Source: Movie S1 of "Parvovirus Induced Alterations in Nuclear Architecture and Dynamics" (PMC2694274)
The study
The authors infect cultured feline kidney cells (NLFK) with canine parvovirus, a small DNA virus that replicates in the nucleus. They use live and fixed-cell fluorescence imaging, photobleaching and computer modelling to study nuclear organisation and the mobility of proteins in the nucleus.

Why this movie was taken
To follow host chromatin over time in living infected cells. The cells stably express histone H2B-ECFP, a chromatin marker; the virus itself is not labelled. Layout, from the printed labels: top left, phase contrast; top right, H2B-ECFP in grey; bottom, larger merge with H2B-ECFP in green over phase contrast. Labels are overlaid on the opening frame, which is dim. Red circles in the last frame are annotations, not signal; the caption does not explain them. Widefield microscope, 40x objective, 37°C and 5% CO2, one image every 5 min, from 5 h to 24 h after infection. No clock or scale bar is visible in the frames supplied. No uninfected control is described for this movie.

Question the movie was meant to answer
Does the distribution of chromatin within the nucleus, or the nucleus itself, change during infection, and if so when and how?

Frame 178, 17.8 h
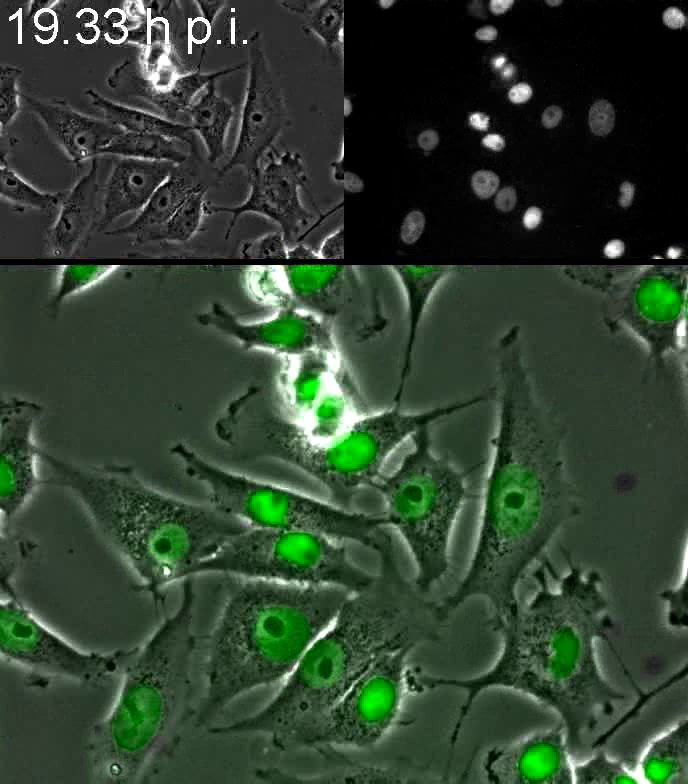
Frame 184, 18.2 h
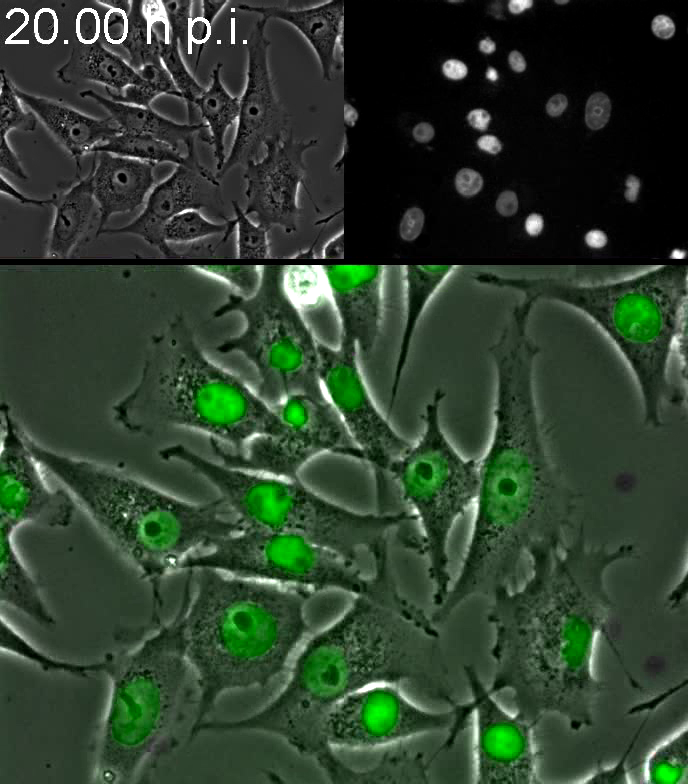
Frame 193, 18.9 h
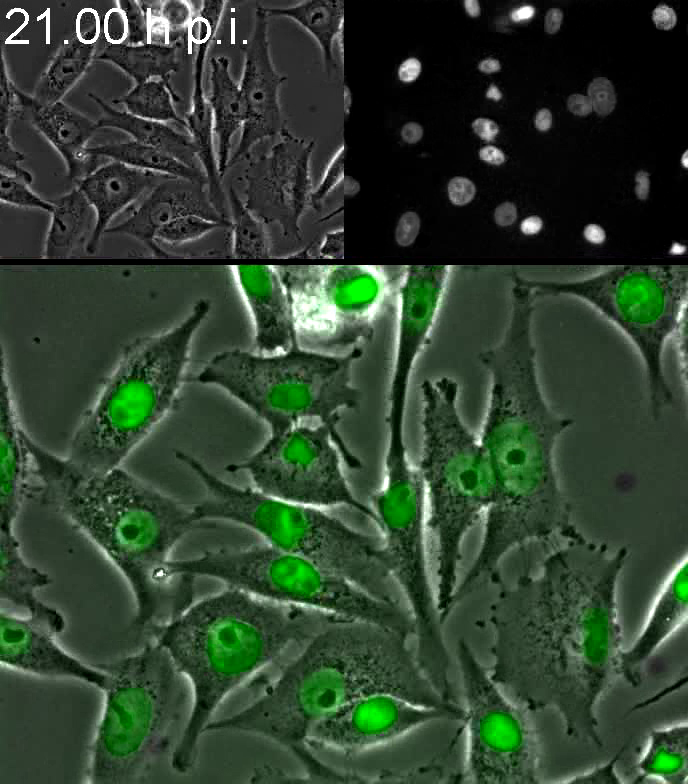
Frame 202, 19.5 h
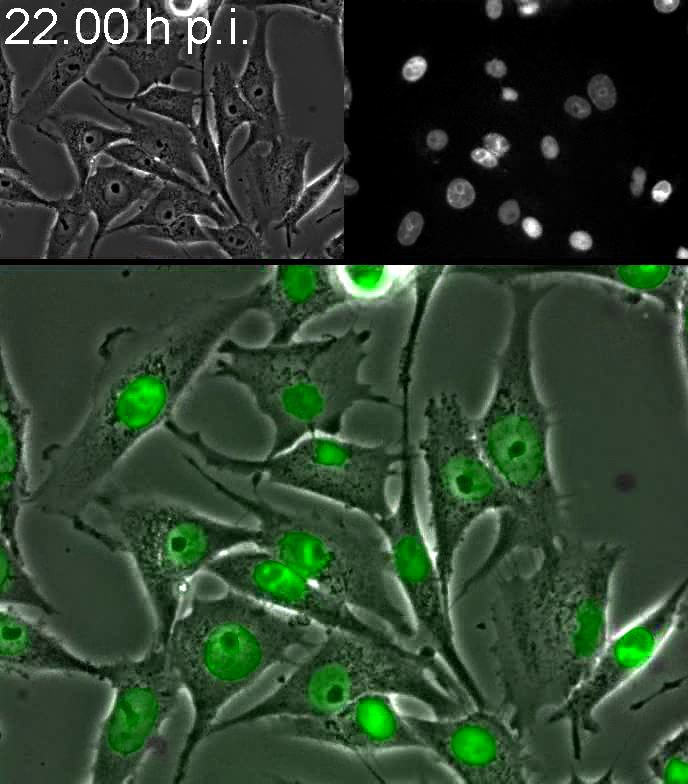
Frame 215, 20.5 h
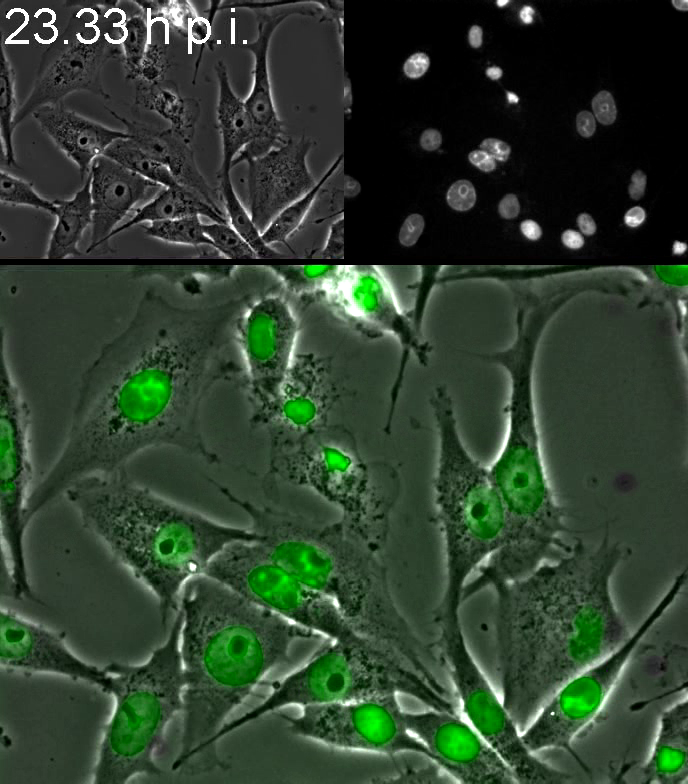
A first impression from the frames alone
Sisters joined by a persistent thread with faint H2B signal die together within one 20-min interval. The thread runs nucleus to nucleus from 20.0 h, about two hours or more after separation, and the smaller nucleus is drawn to a point toward it. Between 22.67 and 23.0 h both nuclei shrink and stay bright, while the cytoplasm turns granular, loses contrast and later shows faint rounded blisters, without prior rounding. Near-simultaneous death suggests a shared cause: a chromatin bridge, an open cytoplasmic bridge passing ions or death signals, or the same infection. The in-place collapse with membrane fading looks more necrosis-like than the shrivelled, phase-bright dead cell elsewhere. The thread signal is near background.

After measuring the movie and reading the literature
Sister cells tethered by chromatin die together
In one sister pair in a virus-treated culture, the two nuclei stayed joined by a thin histone-bearing thread for over three and a half hours, and both cells collapsed within the same 20-minute interval; whether the thread or the virus caused this is untested.

This is one sister pair in one movie, with no mock control, infection marker or death marker. What caused the deaths cannot be tested here.

A cell in this canine parvovirus-treated culture doubled its H2B signal between about 7.7 and 18.3 h, rounded at 18.67 h and divided at about 19.33 h. Its daughters spread, but their nuclei stayed joined. From 20.0 h a dark thread runs between them in phase contrast, and the same line appears in the separate H2B panel. That panel has no phase signal, so the thread carries histone. In 12 of 12 distinct images it forms a ridge (median about 10 grey levels), against a median of 1.4 in 74 other close-pair measurements. Six of the 74 exceed the weakest target image, but none reaches the target median. The smaller nucleus is drawn to a point towards the thread. A persistent chromatin bridge is the likeliest reading; leaked H2B in a thin canal remains possible.

The nuclei differ in area, but the smaller holds 80-86% of the larger one's H2B signal.

Between 22.67 and 23.0 h both nuclei shrank, by 25% and 20%, and brightened, with total H2B unchanged. These are the two largest shrinkages of 122 nucleus-intervals. The lower nucleus had already lost 9% in the interval before, so it may have started first. Outlines faded, granules stayed and rounded blisters appeared, without prior rounding. Automatic phase measures were mixed: image similarity dropped at the collapse, but had also dropped earlier in the living lower cell; granule fraction and ring texture gave no consistent change. Collapse in place suggests lytic death, without proof. The line was still visible afterwards.

Why together? Unconnected sisters often die at similar times, and two independent deaths spread over 11 intervals would coincide about one time in eleven. A signal through an open bridge is possible, but the cell margins look separate except at the thread. Of three late abnormal divisions, two survived to the end, so faulty division alone was not fatal. Neither daughter shows marginalised chromatin, and a related parvovirus blocks mitotic entry, so this lineage may not have been productively infected.

The source paper cites the movie only for enlargement of the interchromosomal space. The nearest opened work shows H2B bridges and later death under replication stress. What is left as new is the joint collapse of a still-tethered pair, once. The decisive tests are the 5-min images, membrane and permeability markers, NS1 staining and mock cultures.

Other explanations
1. Shared inheritance or shared infection, bridge incidental (about 40%). For: unconnected sisters under cisplatin have correlated apoptosis times (about 0.64, measured before-division data included) and the same fate about 80% of the time; parvoviruses provoke DNA damage responses and cell death. Against or untested: infection of this lineage is not shown and neither daughter shows the marginalised chromatin the authors use as its sign.

2. Damage from the failed mitosis, including bridge tension (about 25%). For: long-lived bridge, pointed nucleus. Against: 2 of 3 late abnormal divisions survived to the end, one re-forming a dumbbell nucleus and one with sisters that came back together. No damage marker.

3. Death signal or ions through an open bridge (about 20%). For: same interval, physical connection; a lower-then-upper order would fit. Against: continuity untested, margins look separate, and order is not resolved at 20 min.

4. Coincidence or local toxicity, including imaging light (about 15%). For: n = 1, about 1 in 11 by chance, no mock movie. Against: neighbours survived the same interval.

For the thread itself: leaked H2B in a midbody canal or retraction fibre about 12%; compression, focus or overlap artefact about 3% (two channels, 12 of 12 images, moves with the nuclei).

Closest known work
Nearest opened: PMC2851613 (passages): time-lapse of HeLa H2B-GFP under replication stress, with chromatin bridges, small nuclei, fusion of sisters and apoptosis of descendants. Same: H2B bridge after abnormal mitosis, later death. What is left as new: only the joint collapse of two still-tethered sisters, in one pair, in a virus-treated culture.

PMC6299096 (opened): sister cells have correlated apoptosis times and fates, attributed to inheritance. Same: paired sister death. Differs: no bridge; drug, not virus.

PMC10509460 (opened): light-dependent severe bridges with a DNA dye; H2B-RFP-only cells divided normally, which weakens but does not exclude imaging light here.

PMC9773396 (opened): canine parvovirus, late G2/M-checkpoint and caspase effects on the nuclear envelope. PMC3887112 (opened): mouse parvovirus blocks mitotic entry, so this dividing mother may have been uninfected or early in infection. Neither describes bridges in the passages read.

Abstracts only: PMC12528419, PMC12940321, PMC8699595 (bridges delay abscission; bridged nuclei under tension); PMC13743039 (unresolved DNA bridges give open intercellular bridges in worm); PMC3154265 (UV-inactivated AAV, death in mitosis).

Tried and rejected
The H2B estimate from the merge was too blocky to show the thread; the grey panel was used. Ring texture did not detect the death. Image-to-image correlation detected it but also dropped earlier while the lower cell was alive, and the dark-granule fraction moved in opposite directions in the two cells. A second persistent thread was looked for in 74 close-pair measurements and not found; the highest was a one-image edge-like line. Loss of H2B at death was rejected. Strongly unequal chromatin was not supported (ratio 0.80-0.86). A published case of bridge-linked sisters dying together was searched for and not found, in openly licensed titles and abstracts only. A trend towards faulty late divisions was not claimed: 3 events, no mock movie.

